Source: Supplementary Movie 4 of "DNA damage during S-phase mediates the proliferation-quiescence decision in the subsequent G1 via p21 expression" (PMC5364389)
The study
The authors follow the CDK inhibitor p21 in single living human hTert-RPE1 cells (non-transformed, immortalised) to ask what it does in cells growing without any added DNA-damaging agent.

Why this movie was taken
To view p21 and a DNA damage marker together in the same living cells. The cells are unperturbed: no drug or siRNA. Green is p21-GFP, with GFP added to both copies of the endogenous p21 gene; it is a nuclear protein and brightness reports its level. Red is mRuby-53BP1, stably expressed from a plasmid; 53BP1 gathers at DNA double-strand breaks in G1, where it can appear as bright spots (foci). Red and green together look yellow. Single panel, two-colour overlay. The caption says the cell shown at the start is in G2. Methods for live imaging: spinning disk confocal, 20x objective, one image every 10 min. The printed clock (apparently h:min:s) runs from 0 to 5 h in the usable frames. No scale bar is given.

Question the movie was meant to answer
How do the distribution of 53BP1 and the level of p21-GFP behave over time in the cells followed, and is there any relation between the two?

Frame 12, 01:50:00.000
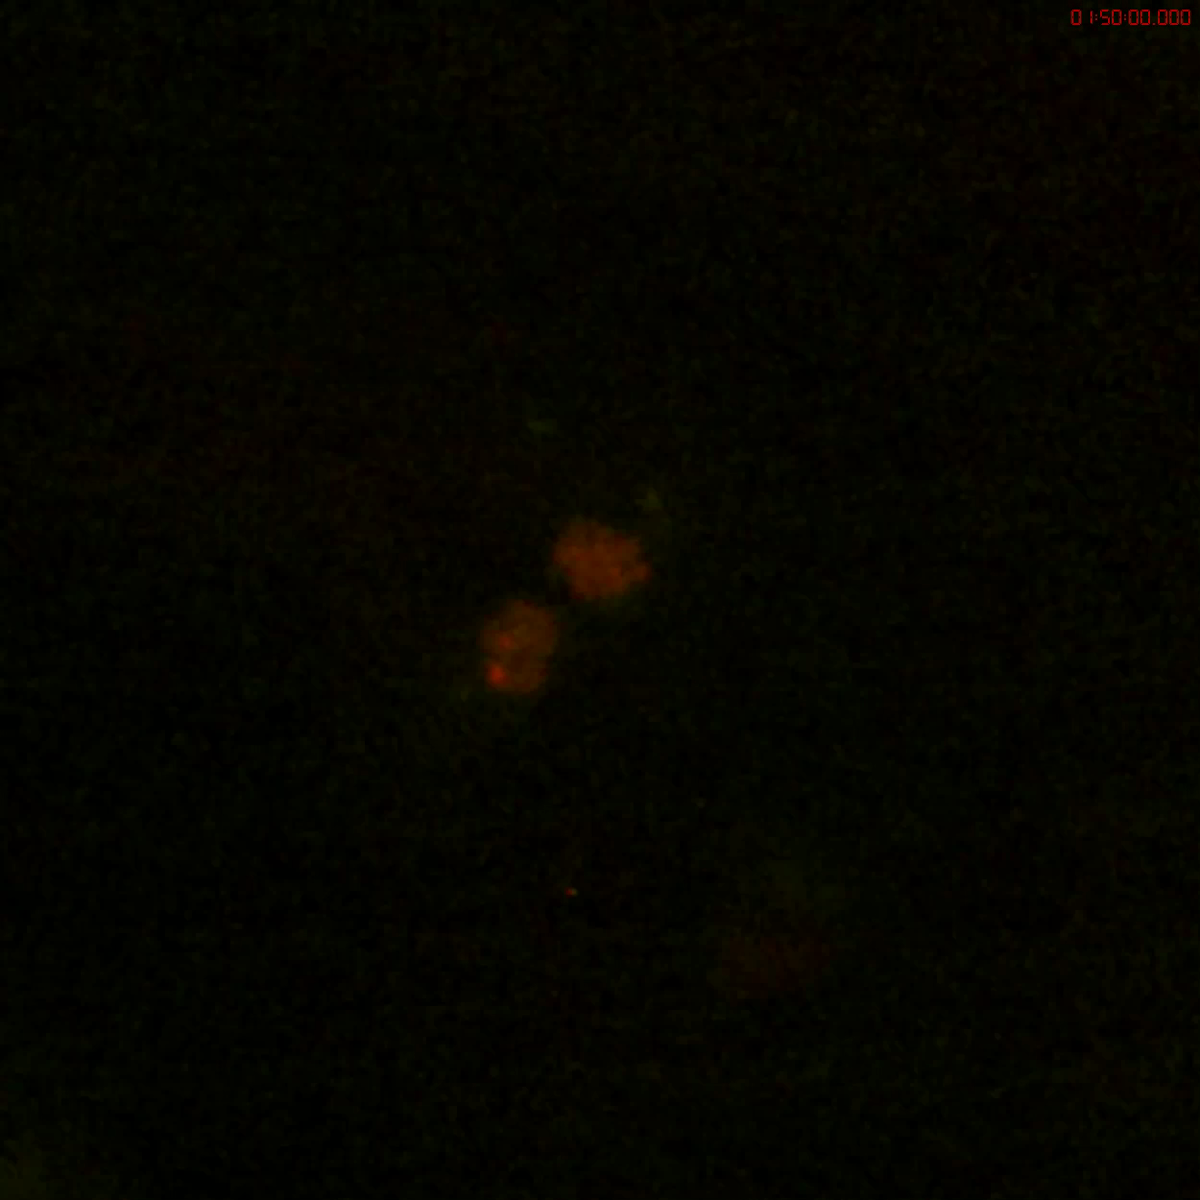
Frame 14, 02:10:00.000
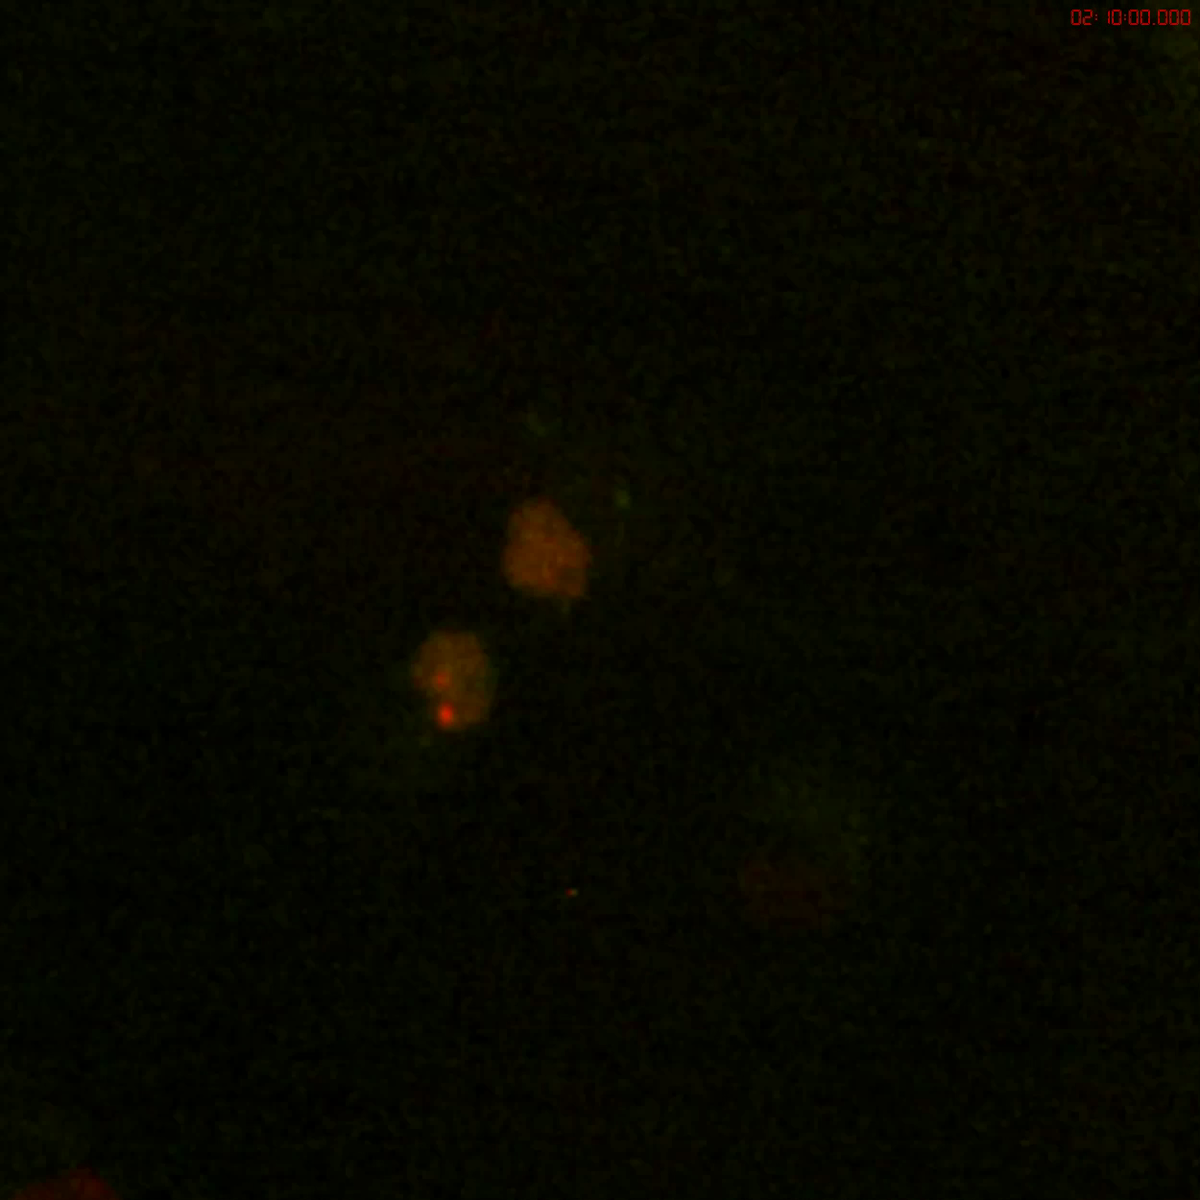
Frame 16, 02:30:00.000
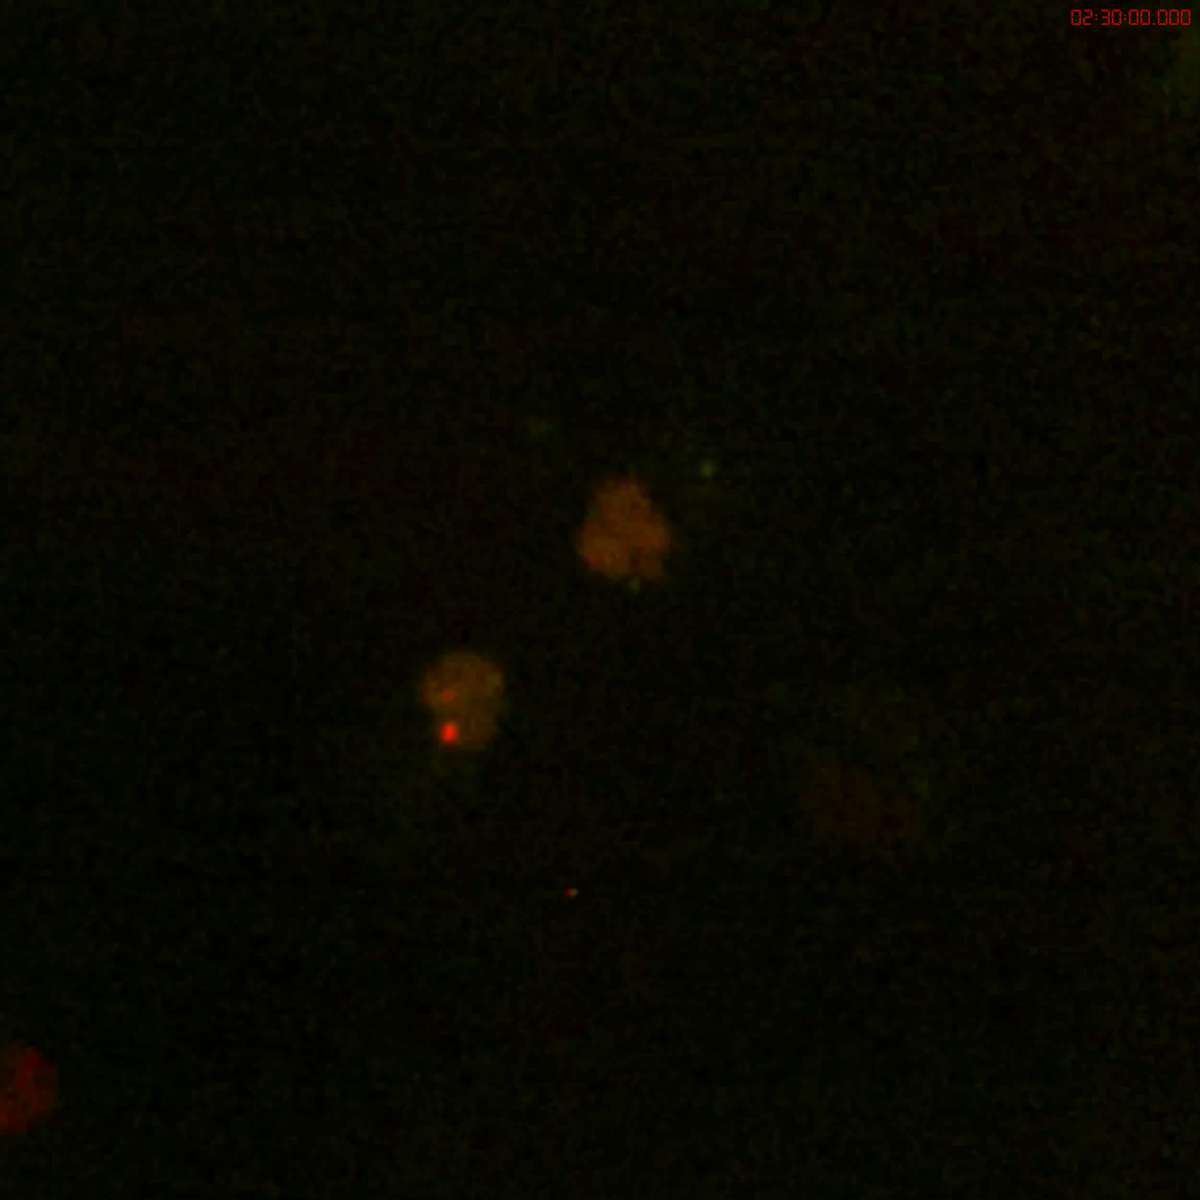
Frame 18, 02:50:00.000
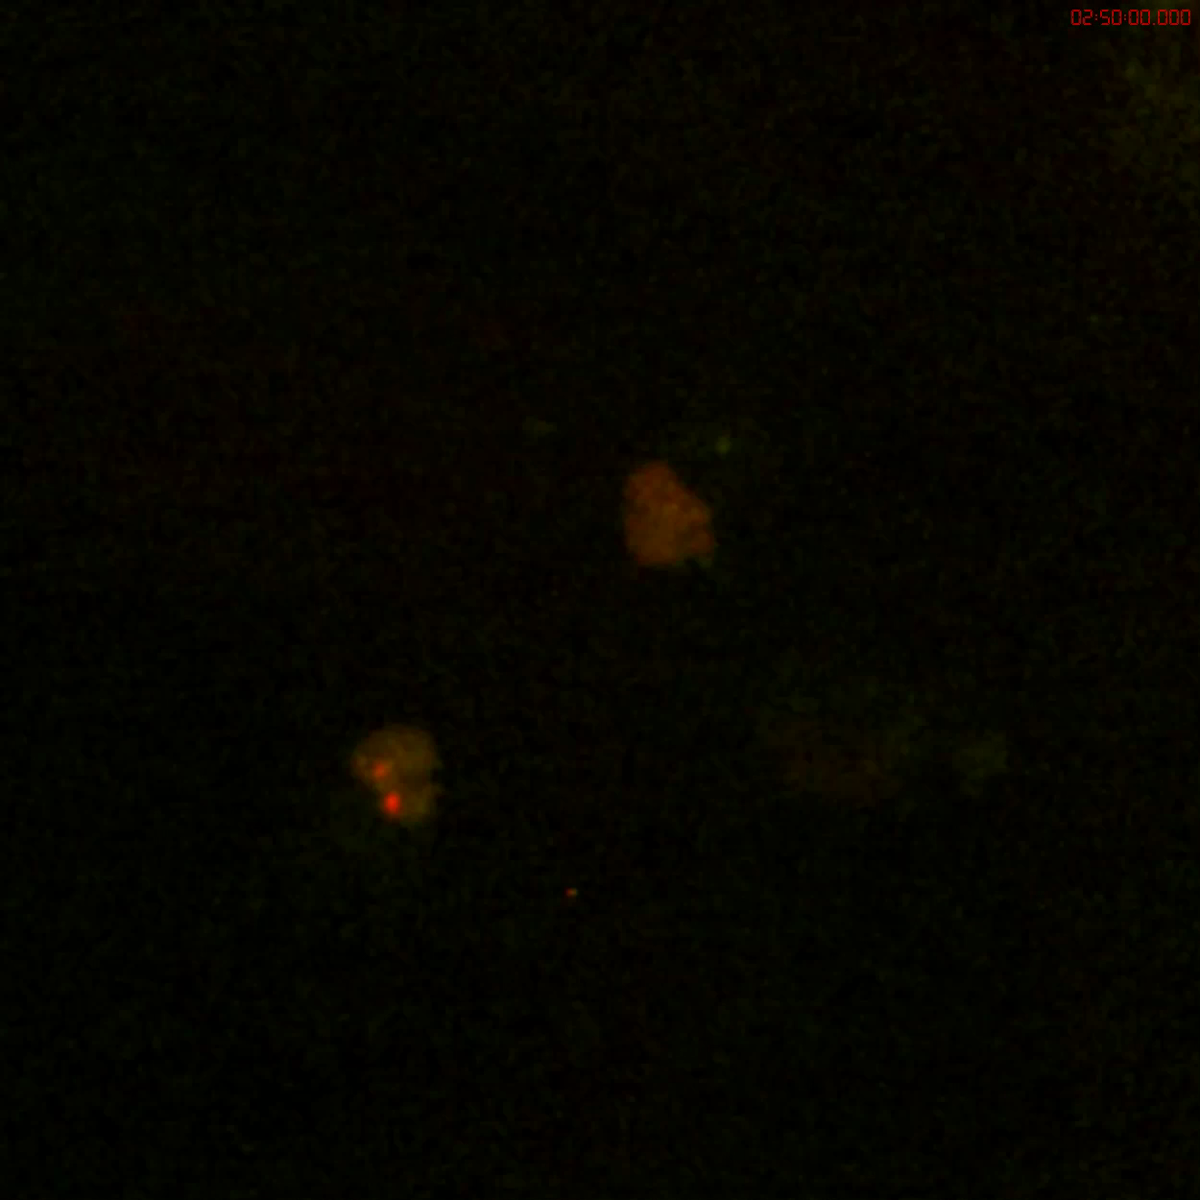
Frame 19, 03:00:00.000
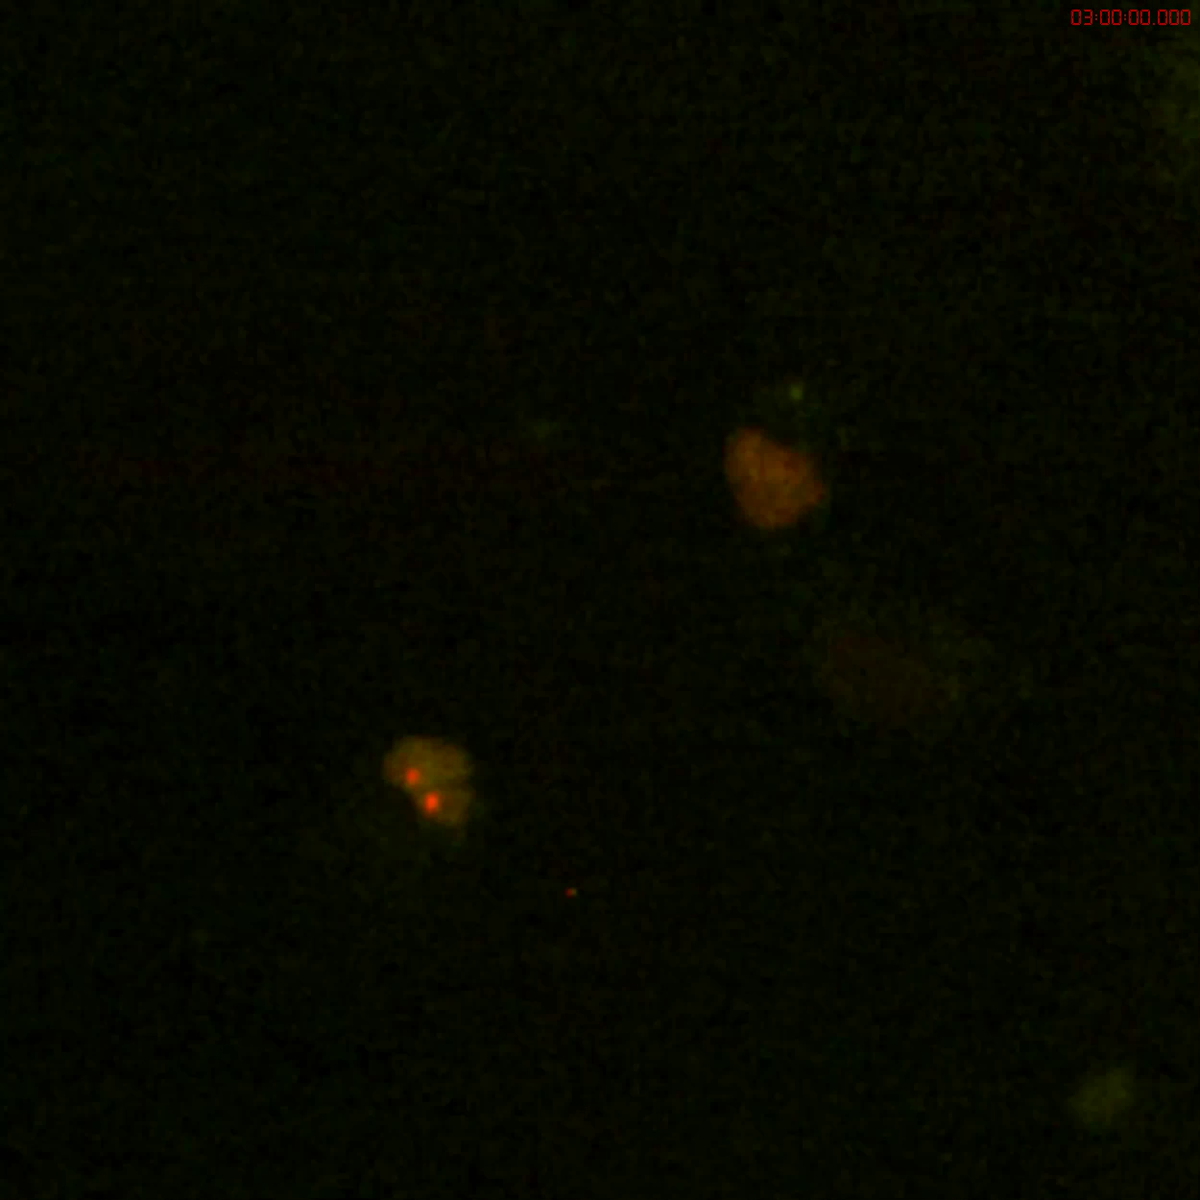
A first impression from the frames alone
53BP1 foci are confined to one sister, and only that sister builds up p21. In the frames, one daughter has two 53BP1 spots at 01:40, within about 20 minutes of visible cleavage, while its sister shows no distinct focus through 05:00. p21-GFP starts equal in the pair. It separates at about 02:50 and reaches roughly threefold by 05:00. In other work, under-replicated loci often give foci in both daughters, so one-sided marking is worth explaining. Inference: the mother's lesion may have been resolved unequally at anaphase (for example one broken or bridged chromatid going to one cell), or damage arose in mitosis itself. Either would let one mother produce two different G1 fates. One pair cannot establish this.

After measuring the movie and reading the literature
Only the daughter with damage spots accumulates p21
In the one human cell division filmed, one daughter showed spots marking broken DNA and about an hour later that daughter alone began building up the cell-cycle brake p21, which is the result the authors made the movie to show.

What cannot be tested comes first: this is one sister pair, with no p53 reporter, no DNA marker in anaphase and no z-stack, so cause and mechanism are open.

What is seen. A G2 cell without a visible 53BP1 focus (0 of 6 frames) divides at about 01:20. From 01:50 the lower-left daughter carries a focus in 22 of 22 frames; the sister has none in 22. The reader's 01:40 is one frame early, since in that frame the sister's texture scores as high. Synthetic foci show that one about as bright as the nucleus would have been found in the sister; a weaker or out-of-plane one would not.

p21-GFP is equal until 02:00, differs by little more than scatter until 02:40, and stays clearly apart from 02:50, reaching 3.4-fold at 05:00. The focus cell rises from 20 to 56 while the sister falls slightly, 20 to 17. Red stays within about 0.9-1.2, and green has no peak at the foci, so focus, lamp and bleed-through are not the cause. Equal starting levels mean that this difference arises in G1 and not by unequal sharing of p21 protein.

What is inferred. A lesion left from the mother's S phase, marked in one daughter and signalling through p53, is the best account, at about 70% for this pair. The paper's population data support it: p21 goes with damage foci, and replication inhibitors raise foci and p21. Against a simple reading, p21 climbed about twice as fast after one of the two foci had faded, and many cells with foci have low p21 in the paper. A delayed response would explain the first. Why only one daughter is marked is untested.

Other movies lack 53BP1, so the pairing was not testable (0 of 2). Sister tracking there failed; two pairs seen by eye looked similar for about 100 min.

The finding is the stated content of the movie: the legend describes it and Supplementary Fig. 4d prints stills of the same pair. Fig. 3d counts one-sided foci in 41 of 142 pairs, so it is common in these cells. The authors report single-daughter arrest in 9 of 64 pairs and propose asymmetric inheritance, although sister p21 is usually correlated. A review notes that such bodies are frequently symmetric. The result is real and already in the source paper; only this pair's measured time course is added.

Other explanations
1. Sister has a weak or out-of-plane focus (about 20%). For: sensitivity only about 1x nuclear level; no z-stack mentioned in the Methods passages read. Against: 0 of 22 frames in a moving nucleus, and its p21 stays flat.
2. Damage made in mitosis rather than inherited (about 20%). For: 0 of 6 mother frames with a focus. Against: 53BP1 marks such lesions mainly in G1, so absence in G2 is weak evidence; mitosis not visibly prolonged (frames 7 to 9-10).
3. Unrelated p21 fluctuation that happens to coincide (about 10%). For: one pair; p21 accelerates as a focus disappears; many foci-bearing cells in the paper have low p21 (Fig. 3b, Supp. Fig. 4a). Against: population correlation.
4. Imaging artefact (<2%). Against: flat red ratio, no bleed-through.

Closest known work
Nearest: PMC5364389 (source, opened): the same pair and the same finding, with counts of one-sided foci and of single arrest. Left as new: only this pair's measured time course.
PMC5751214 (review, opened): 53BP1 bodies frequently form symmetrically in daughters, come from stress in the mother's cycle, and go with p53-dependent p21 and G1 arrest.
PMC5597640 (opened): discusses 53BP1 bodies in daughters after BRCA2 loss; no sister comparison in passages read.
PMC10673849 (opened): endogenous damage and p21 dynamics; my keywords found nothing on sisters or 53BP1 foci.
PMC5813243, PMC6226235 (abstract only): bridge breakage as a possible route to damage.

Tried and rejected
Rejected artefacts: defocus or illumination, bleed-through, saturation, identical frames. Onset at 01:40 rejected (sister scores higher in that frame). Yellow spots in mitotic frames 7-10 are in both channels and not counted as 53BP1 foci. Sister tracking in Movies 1 and 2: a check printed nothing, checks found 0 pairs, loosened rules gave 7 and 14 candidates. Of the two looked at, frame 78 linked a bright unrelated nucleus to a daughter; frame 123 is a real pair whose late tracked divergence (18 against 43) is probably a track swap, unresolved. No statistic is claimed.

